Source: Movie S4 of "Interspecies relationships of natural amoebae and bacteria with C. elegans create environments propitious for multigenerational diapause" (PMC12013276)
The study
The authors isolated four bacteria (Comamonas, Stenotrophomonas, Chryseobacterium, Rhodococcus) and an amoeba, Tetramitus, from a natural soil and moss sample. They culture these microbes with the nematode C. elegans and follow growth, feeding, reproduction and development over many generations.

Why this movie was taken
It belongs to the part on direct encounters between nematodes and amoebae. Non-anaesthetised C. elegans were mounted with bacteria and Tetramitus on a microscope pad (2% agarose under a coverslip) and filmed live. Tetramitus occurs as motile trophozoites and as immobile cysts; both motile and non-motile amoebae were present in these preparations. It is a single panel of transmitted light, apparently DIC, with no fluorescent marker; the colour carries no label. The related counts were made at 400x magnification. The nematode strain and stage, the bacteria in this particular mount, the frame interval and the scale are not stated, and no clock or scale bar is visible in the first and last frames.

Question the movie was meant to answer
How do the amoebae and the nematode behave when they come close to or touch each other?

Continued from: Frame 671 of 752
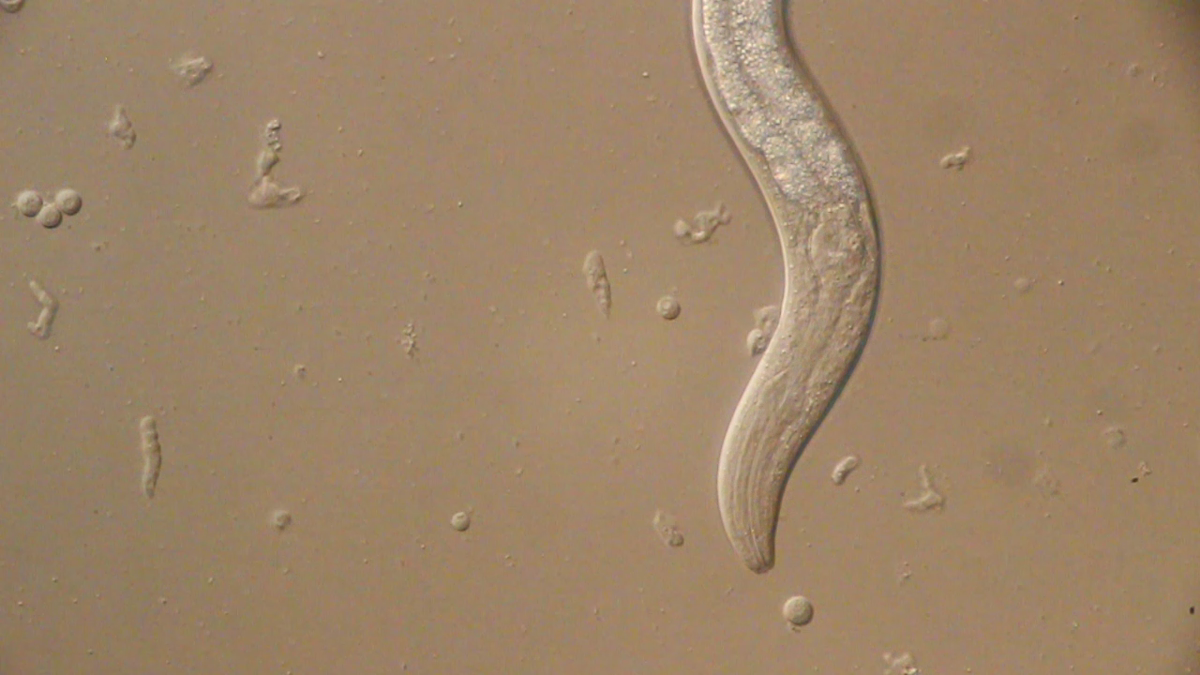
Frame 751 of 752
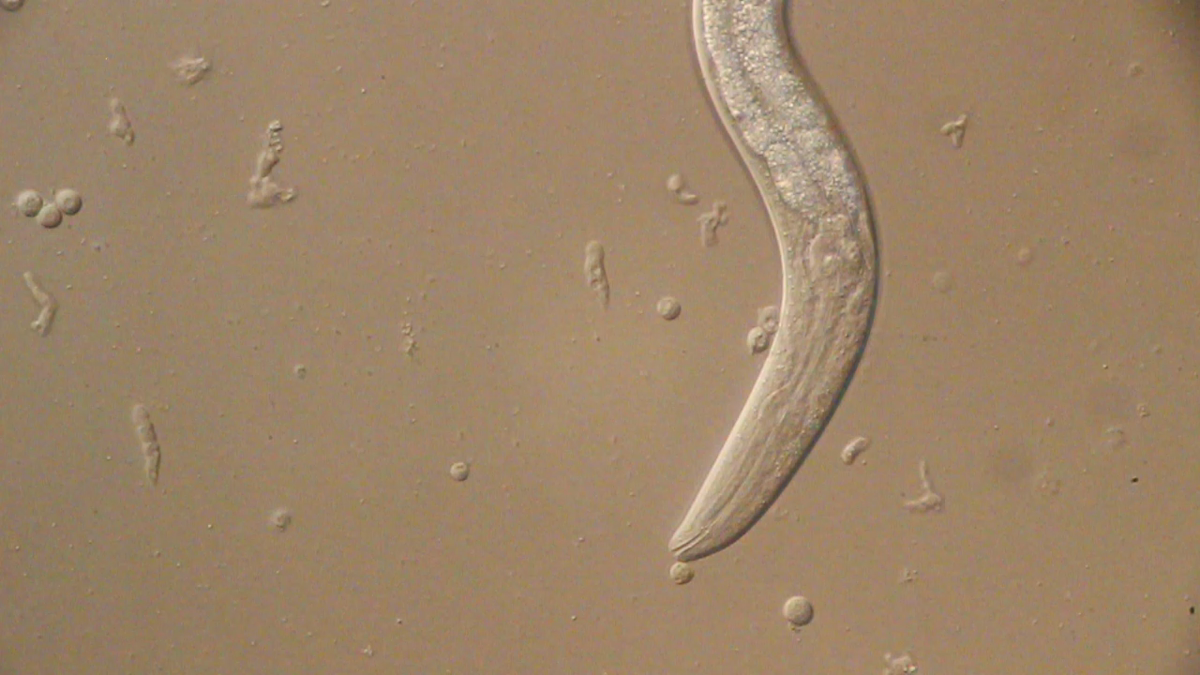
The worm finally dislodges the granular amoeba with its mouth, but does not swallow it. As the head curls inward, its lips meet that cell at about frame 685 and push it along; it lies folded across the lips as a thick band, then becomes a compact round cell by 693. It can be followed throughout, so the round cell at the mouth is the same amoeba, pulled off the pad with its lobes withdrawn. The change takes only about two frames, so elastic recoil after detachment or cortical contraction could cause it, but encystment could not. No debris appears at the mouth, although a bite taken out of the cell cannot be excluded.

The amoeba stays at the lips as they reach furthest inward, then follows the quick straightening stroke, when pushing alone would have left it behind. Pharyngeal suction or sticky contact could hold it, with fluid drag helping. The hold looks loose: the cell slips to the side of the lips, a small gap opens near frame 735, and the next curl brings them together again. It remains outside, perhaps because a rounded cell is hard to draw in, and the worm neither recoils nor advances more than slightly.

Beside the body, the small oval amoeba drifts tailward clear of the branched one, which reshapes in place, so their contact was temporary and no engulfment followed.

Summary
C. elegans bends its pressurised body by alternating contraction of opposing muscles and feeds by pharyngeal suction; Tetramitus trophozoites reshape through their cytoskeleton and engulf bacteria. No frame interval is given, so times are frame numbers.

The worm swept its head wide and slid forward by 57, and at 49–55 a lobed amoeba disappeared into its mouth. Granular debris came out at 57, was almost gone by 61, and left a faint smear at 67. Smaller scanning arcs followed. From 215 to 225 the mount moved while the head slowly curled inward. The body crept headward unevenly through much of the movie, clearly between 323 and 511, often fastest as the head straightened; it stalled by 605 and slid again by 671.

Some amoebae held their places while changing outline, probably attached trophozoites. Loose cells mostly drifted together, suggesting flow beneath the coverslip. An elongated amoeba moved more slowly, broad end first, past a fixed neighbour, probably by crawling. The flank pressed the paired cells sideways without carrying them along. A granular amoeba resisted several approaches until about 685, when the lips dislodged it; it was round by 693 and followed the mouth. Pumping itself was never resolved.

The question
The movie largely answers this for the worm. Contact can end in feeding: one trophozoite is taken in within about six frames of touching the lips (49–55), probably broken, with part expelled. It can also end in nothing: the worm presses past the paired cells (323–751), passes over the granular amoeba (605–671), and later holds it loosely at the lips without swallowing it (685–751). The worm shows no clear avoidance; nose touch can trigger reversal in C. elegans (PMC2729924), but none follows these contacts.

Amoebae show no clear attack, attachment to the cuticle or retreat; displacements near the worm can be explained by pushing or flow. One worm, one ingestion, unknown depth and an unknown interval prevent generalisation.

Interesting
First, the eaten amoeba was spread and lobed, whereas the one left at the lips had become a smaller-looking round cell, so size alone does not explain the outcome. Rounding up might make a trophozoite hard to draw in. In another movie of this study, a flat amoeba disappears at the lips while round cells beside the mouth stay. The contrast is clear, the protection speculative. Offer labelled spread and rounded cells and count ingestion.

Second, granules left the mouth after the intake (57–67). Normal backflow of fluid, leakage from a burst cell or spitting (PMC8331187) could cause this; I am confident of the event, not of its cause. High-speed imaging of the pharynx with a cytoplasmic amoeba label would separate these.

Third, roundness may be a poor guide to amoeba state. A granular trophozoite became round within about two frames (691–693), too fast for encystment, and one round cell in the pair shows internal structure and a small projection (323). Counts of motile and non-motile cells might misassign such cells; I am fairly sure. A cyst-wall stain and tracking for renewed crawling would test it.

